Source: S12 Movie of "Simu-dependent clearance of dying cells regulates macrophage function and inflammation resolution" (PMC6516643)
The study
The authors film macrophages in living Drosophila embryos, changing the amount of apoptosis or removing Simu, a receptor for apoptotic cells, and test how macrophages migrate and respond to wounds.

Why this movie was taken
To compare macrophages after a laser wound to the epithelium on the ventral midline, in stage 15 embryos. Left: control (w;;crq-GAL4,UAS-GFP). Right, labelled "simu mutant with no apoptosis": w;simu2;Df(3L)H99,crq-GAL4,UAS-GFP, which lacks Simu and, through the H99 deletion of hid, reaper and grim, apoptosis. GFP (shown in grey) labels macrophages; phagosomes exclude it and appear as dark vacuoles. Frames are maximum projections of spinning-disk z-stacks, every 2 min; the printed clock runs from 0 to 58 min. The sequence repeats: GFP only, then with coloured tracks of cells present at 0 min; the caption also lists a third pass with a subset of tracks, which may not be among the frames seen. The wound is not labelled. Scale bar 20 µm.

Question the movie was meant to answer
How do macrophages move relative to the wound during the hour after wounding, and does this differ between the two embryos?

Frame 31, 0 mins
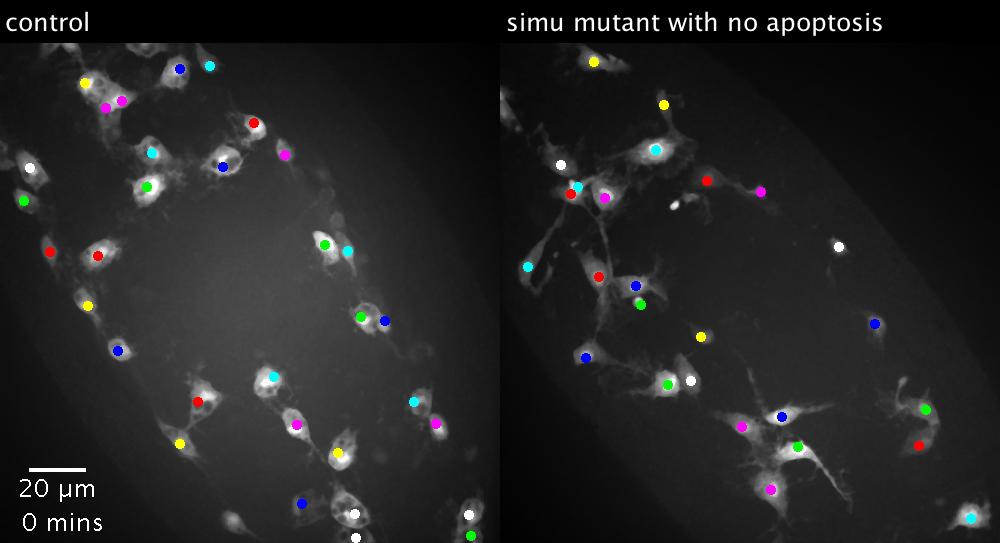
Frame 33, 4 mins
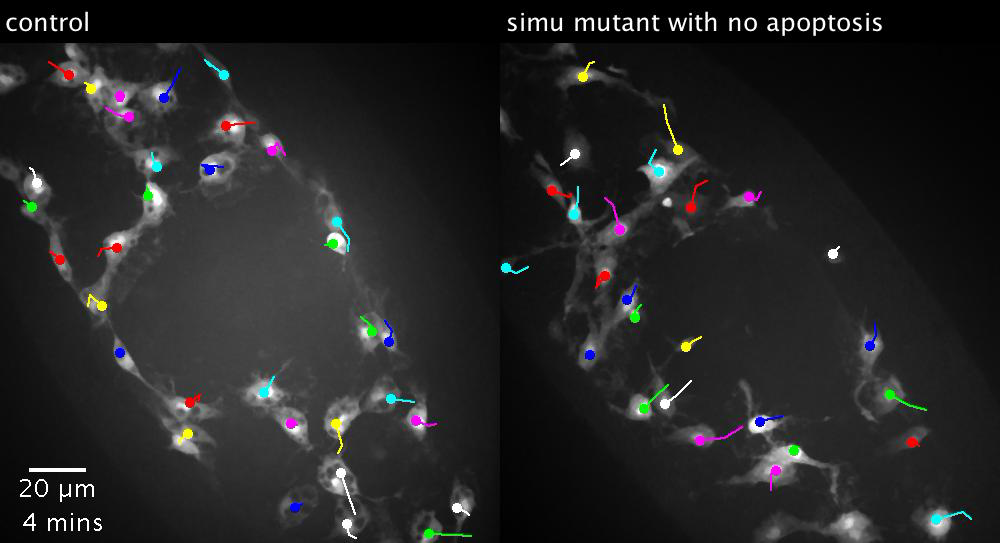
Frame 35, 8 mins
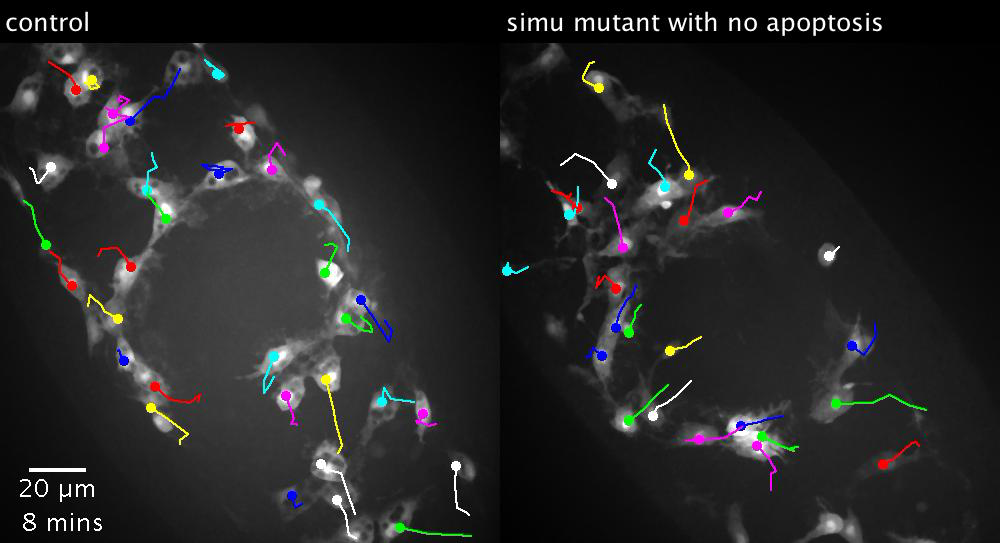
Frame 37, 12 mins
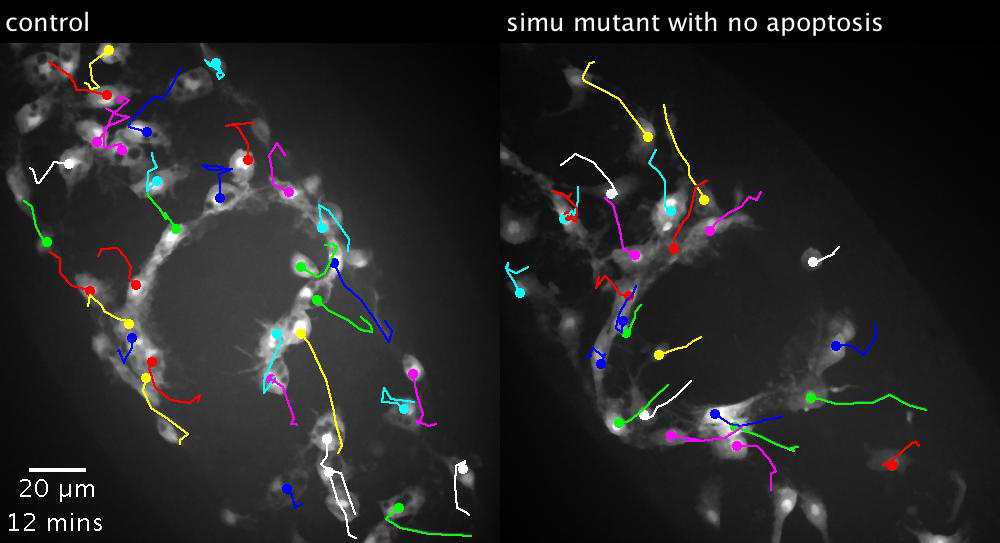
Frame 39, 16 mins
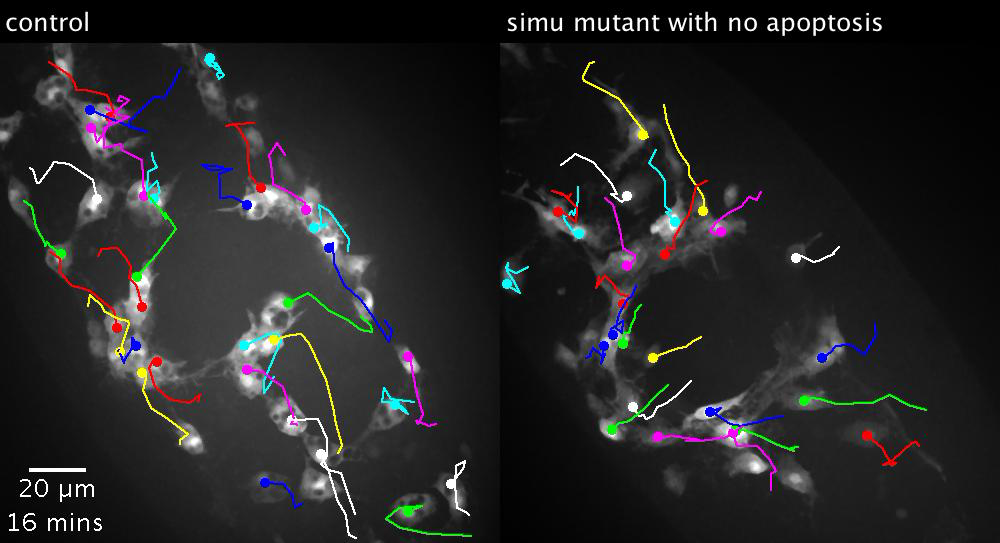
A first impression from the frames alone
Mutant macrophages approach, slow near the rim, then retreat, sometimes reversibly. Seen: tracked cells approach at up to about 6 µm/min, stall at 20-26 min, and several later move outward by 10-23 µm; at least one leaver turns back. Control recruits still arrive at about 50 min. Inference: attraction works while retention is weaker. Simu recognises phosphatidylserine (established), so loss of a ligand-receptor hold at the rim is one possible cause. Contact repulsion, fewer starting cells and distant wanderers are alternatives.

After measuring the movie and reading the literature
Macrophages without Simu leave wounds too early
Fly immune cells lacking the receptor Simu still crawl to a wound, but some back away within the hour (six cells marked in this mutant embryo, one in the control), which is what the authors made the movie to show and had already measured in many embryos.

Macrophages in a fly embryo crawl to a laser wound and mostly stay for the hour filmed. The first reader saw mutant cells approach, slow near the rim and go away again. Outward movement is real, but that full sequence holds for only one of six marked cells, and the main result is the stated purpose of the movie.

The reader saw two passes. Frames 61-120 hold a third, in which the authors mark six mutant cells and one control cell; Fig 8a names them 'leavers'. Five of the six moved outward by 15 µm or more. Only red and blue clearly touched the bright rim: red was 2-3 µm away at 16-20 min and 24 µm at 38 min; blue 2-5 µm until 36 min and 21 µm by 42 min, without slowing first. Magenta slowed, went out, came partly back and left again, the one clear reversal. Yellow's retreat is largely the rim moving.

I then applied one distance rule to the coloured tracks in both embryos. Of tracks that approached, 5 of 15 mutant and 3 of 21 control ended at least 10 µm further out; 11 of 15 and 10 of 21 slowed. The direction agrees, but the linking missed two known leavers and there is one embryo of each kind. Slowing is therefore not a mutant trait. Fluorescence near the rim did not fall in the mutant until the last time point, and another double mutant, in S9, keeps a full ring. These go against a strong effect in every embryo, and Fig 8b itself shows some double mutants with no leavers.

The cause was tested by the authors, not by me. Leaving rises in simu and simu;H99 but not H99 embryos, and falls when Simu is restored in macrophages only. Simu without its phosphatidylserine-binding region retains cells less well, and phosphatidylserine is exposed at the wound. Distraction by dead cells is unlikely, since leaving persists without apoptosis; a later paper found no extra leaving in repo mutants overloaded with dead cells. A direct hold remains an inference; the authors also allow an indirect route. Contact repulsion could contribute in single cells.

Dwell time, and matching for cell number and distance, could not be tested here. I did not find dwell time or return frequency plotted; Methods mention returners only as a counting rule. What is left as new is one turning cell. The finding is in the source paper and scores low.

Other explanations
Uncleared apoptotic cells pull macrophages away: about 5%; leaving persists without apoptosis. They do explain failure to respond in simu alone (Fig 7).
Rim recession or drift: excluded for red and blue (rim changed by a few µm); accounts for much of yellow's widening gap, 1 of 6.
Contact repulsion or crowding: cannot be excluded for single cells (about 20% contribution); crowded control rim, yet one marked leaver.
Wanderers that never docked: plausible for 2 of 6 mutant leavers (yellow, cyan), about 40%, and for the single control leaver; open for green and magenta.
Fewer starting cells: the published score is a proportion of cells at the wound, so unlikely to explain Fig 8b; not tested by matching.
Slowing on arrival is ordinary: favoured; 10 of 21 control tracks slow too.

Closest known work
PMC6516643 (source, opened): same result and embryo, plus the genotypes and rescue the reader asked for. Left over: slowing, dwell time and turn-back, with 1 clear turn-back here.
PMC7428013 (opened): same '% leavers' score in repo mutants overloaded with apoptotic cells, n = 7 and 9, no change (P > 0.999); differs in gene.
PMC8060507 (opened by keyword, no match on leaving or retention).
PMC10811221 (title and opening only).

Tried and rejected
Strict colour thresholds for dots lost many positions; hue matching replaced them. Rim edges for green and late blue jump between cells, so a fixed-centre distance was added. GFP share near the rim was coarse and did not support bulk loss. Automatic linking of all tracks missed 2 of 6 known leavers and cannot give a rate. Searches found no independent report of Simu-dependent retention; they cover titles and abstracts only.

